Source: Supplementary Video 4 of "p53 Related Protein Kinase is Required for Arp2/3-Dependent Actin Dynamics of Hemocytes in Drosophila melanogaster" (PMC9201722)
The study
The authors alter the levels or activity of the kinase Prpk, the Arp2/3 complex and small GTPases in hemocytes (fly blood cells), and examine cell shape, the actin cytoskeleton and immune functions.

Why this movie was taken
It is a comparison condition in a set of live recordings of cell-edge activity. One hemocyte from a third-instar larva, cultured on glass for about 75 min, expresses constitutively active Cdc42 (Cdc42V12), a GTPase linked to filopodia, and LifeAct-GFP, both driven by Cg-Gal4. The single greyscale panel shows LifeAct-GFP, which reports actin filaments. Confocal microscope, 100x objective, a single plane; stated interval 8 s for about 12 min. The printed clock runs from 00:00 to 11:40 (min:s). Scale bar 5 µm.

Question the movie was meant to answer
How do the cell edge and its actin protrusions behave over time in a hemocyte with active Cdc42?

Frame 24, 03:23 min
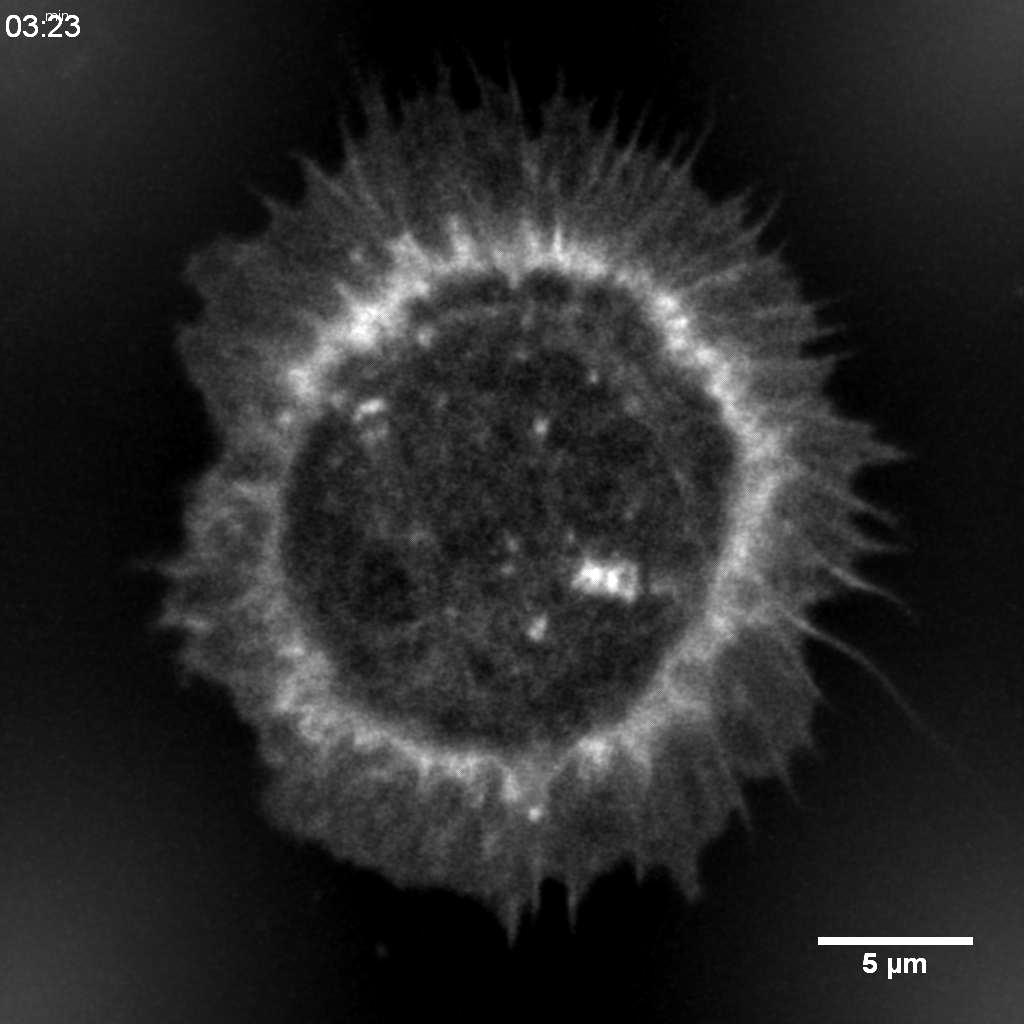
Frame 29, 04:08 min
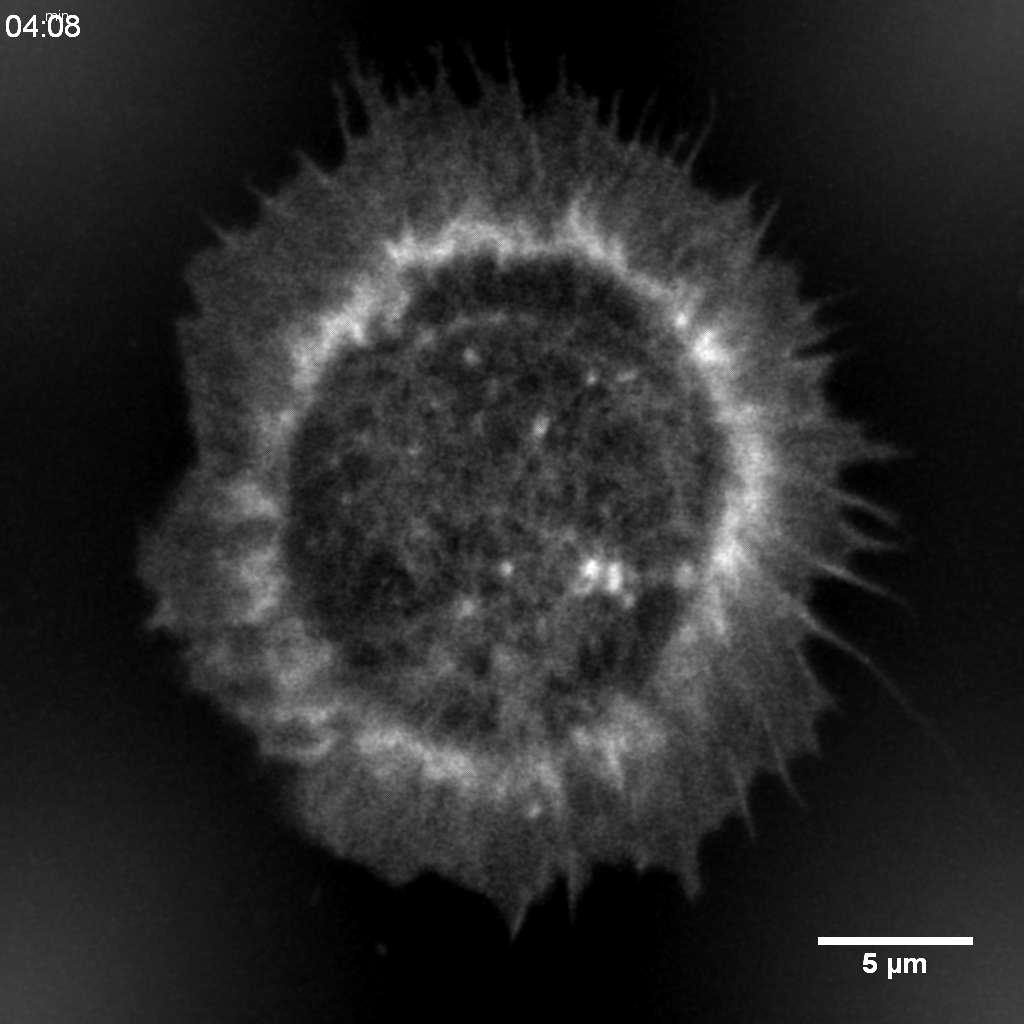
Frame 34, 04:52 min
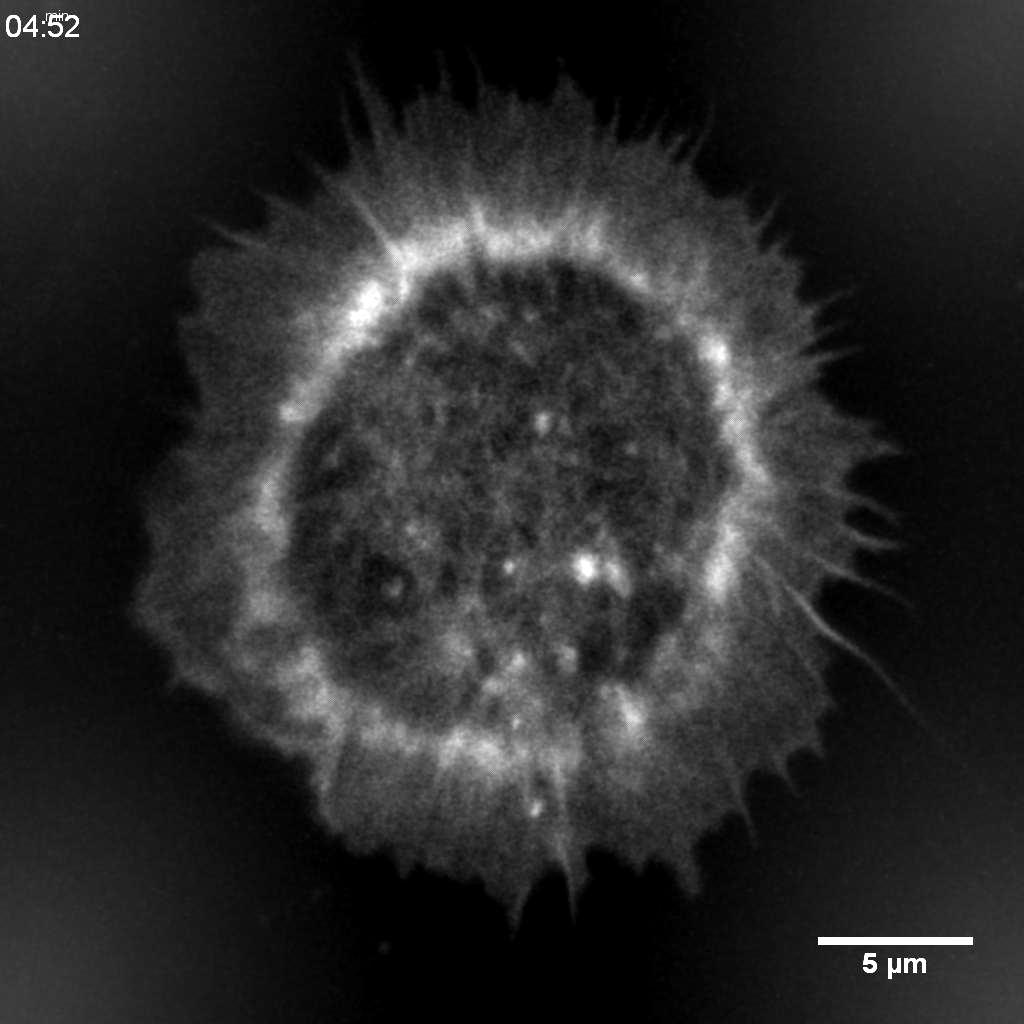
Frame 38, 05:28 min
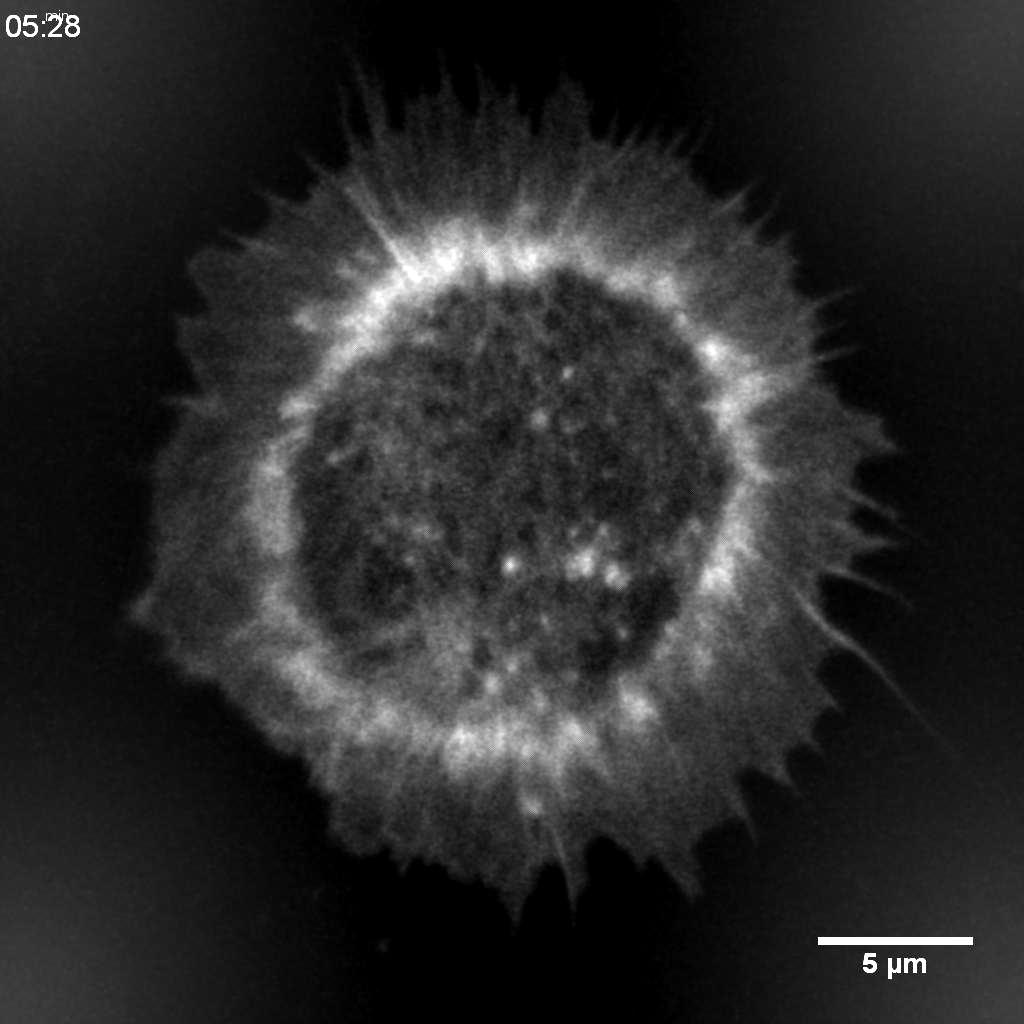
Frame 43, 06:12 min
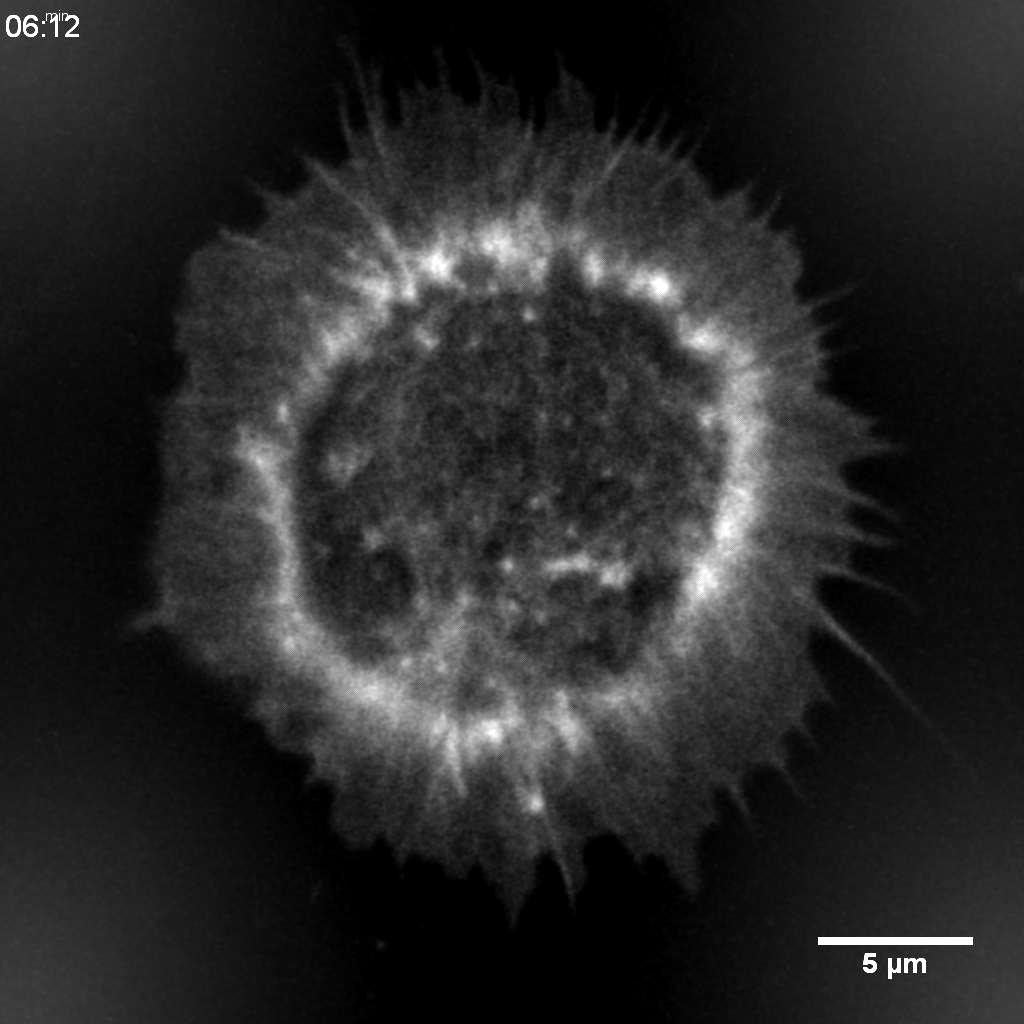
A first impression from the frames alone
One smooth sheet protrusion travels sideways around an otherwise stationary edge and then dies out. The frames show the sheet filling notches ahead while the margin behind it withdraws, so the lobe moves along the edge while cell size hardly changes. By frame 59 it has become scalloped. Active Cdc42 is expected to favour spikes, so an organised lateral wave of sheet growth is not explained by the background. Lateral protrusion waves with local activation and delayed shut-off are known in other spreading cells. If Cdc42 is locked active here, the shut-off must lie downstream of it or in another pathway such as Rac, Arp2/3, Frl or membrane tension (inference).

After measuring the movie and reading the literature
A sheet-like bulge crawls around a fly cell
In the one recorded fly blood cell given an always-on form of the protein Cdc42, a thin bulge of the cell margin moved sideways about a quarter of the way around the cell in roughly four to five minutes, advancing ahead and shrinking behind, and then faded.

Limits first. This is one event in the only Cdc42V12 cell available. No GTPase, actin-nucleator or myosin marker was imaged. One of two ordering tests fails once overall size change and shift are removed.

A hemocyte with active Cdc42 would be expected to make spikes. In this cell the margin also carried a broad, smooth lobe that moved sideways. Mapping edge radius against angle and time gives a diagonal band from the lower-left margin (about 255°, frame 20) across the left side (175-220°, frames 31-37) to the upper left (150-170°, frames 48-51), at roughly 4.3 µm/min over about 100°. It starts slightly before the reader's frame 24. Between 165 and 210° the margin moved out 1.3-1.8 µm and drew back 1.6-1.9 µm. Contours show notches filling ahead and withdrawal behind; the edge is smoothest as the lobe passes and scalloped again later. The right and top margin barely moved, but the lower flank also pulsed.

A brightness-independent edge gives the same band. Time-shuffled angular blocks seldom match it: peak order beats the 99th percentile, lag correlation only the 95th. After removing size change and shift, lag correlation beats all 1000 shuffles but peak order is matched by 176 of 1000. With a weak link at 225°, staggered separate advances remain possible. The sector was chosen after seeing the band. The movie is smoothed in time with wrap-around, which blurs timing but does not create lateral order. Some lower-flank withdrawal is dimming, and two registration outliers of about 0.7 µm were not separately explained.

The one control cell has no such lobe; the Arpc4 and Prpk knockdown cells lack a broad sheet to test. Genotype therefore cannot be assigned as cause.

The paper says only that protrusions are highly dynamic in Cdc42V12 cells. Supplementary Fig. S2 plots edge velocity and outlines of what appears to be this cell, including the left bulge at 6 min, but reads it as filopodia formation. The event is plotted, not described.

Lateral protrusion waves are already known in many spreading cells, and a lamellipodium travelling around a round Drosophila cell is cited after Pak3 loss; an excitable-actin model produces transient lamellipodia under constant upstream signalling. What is left as new is one example in another genotype and probably another cell type. Where the shut-off lies is not shown.

My reading: a real lateral protrusion wave in this cell (about 65%), an instance of known behaviour. Deciding test: kymographs from unsmoothed recordings of many control and Cdc42V12 hemocytes, then with Pak3 or Frl removed.

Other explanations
1) Separate local advances that happen to be staggered (about 0.22). For: peak times come in steps (17-20, 24-26, 31-37, 48-51), the advance at 225° is weak (0.28 µm), and peak order is not significant after size and shift are removed (176 of 1000 shuffles). Against: contours and maps show a visually continuous lobe; lag correlation exceeds 1000 of 1000 shuffles.
2) Rocking, slow shift or focus tilt (about 0.09). For: ring and lamella brightness change over the lower-left sector, area pulses, registration gave about 0.7 µm at frames 49 and 73. Against: the opposite margin does not move reciprocally by a similar amount; notch filling is a change of shape; the gradient edge agrees.
3) Thresholding or wrap-around temporal filtering (about 0.04). For: the filter is real, and lower-flank withdrawal at frames 45-60 shrinks with the gradient edge, so part is dimming. Against: the lobe survives the change of method, and a filter in time alone does not create lateral order.
4) Within the wave reading, a Cdc42-Frl sheet rather than a Rac-WAVE sheet: untested.

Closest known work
Nearest opened: PMC3914813 (passages), 'Formation of Transient Lamellipodia'. It states that a variety of spreading cells show lateral waves around their circumference (citing Doebereiner 2006), and that after PAK3 depletion a lamellipodium travels around a circular Drosophila cell (its ref. 19); it models excitable actin dynamics with upstream signalling constant. Same: a travelling transient sheet in a round Drosophila cell. Different: Pak3 loss, not active Cdc42; a hemocyte is not mentioned in the passages read. Left as new: only the genotype and cell type of one example. Doebereiner 2006 and ref. 19 were not read; PMC3542403 was tried but is not open.
PMC13395357 (passages): Cdc42V12 binds Frl, and Rac2/Cdc42-Frl sheets support lamellocyte spreading. Same: fly blood cell, Cdc42 linked to sheets. Different: no travelling wave in passages read.
PMC11519390 (passages): Drosophila CYRI controls WAVE lamellipodia; no travelling wave in passages read.
PMC7380942 (abstract only): propagating Rac/Rho waves in migrating cells.
PMC9511706 (abstract only): lamellipodia-like structures needing Rac and Cdc42 but not WRC.

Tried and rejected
Fixed thresholds 18/25/35: band clear at 18; lower-flank withdrawal exaggerated by dimming at higher thresholds. 40%-relative edge noisy at 165-180° (its D=30 and D=45 lag r only 0.30). A travelling ring-actin wave was sought: only broad anti-phase with the edge, no clean travelling band. No further passage was found in the other sectors tested: right/top lag r 0.28 at zero lag, lower right 0.38. Prpk-IR edge map failed because spikes broke the segmentation and was not used; Arpc4-IR was judged by eye only. Pupal Videos 5-9 (2 min interval, z-projections) and Video 10 were not opened.

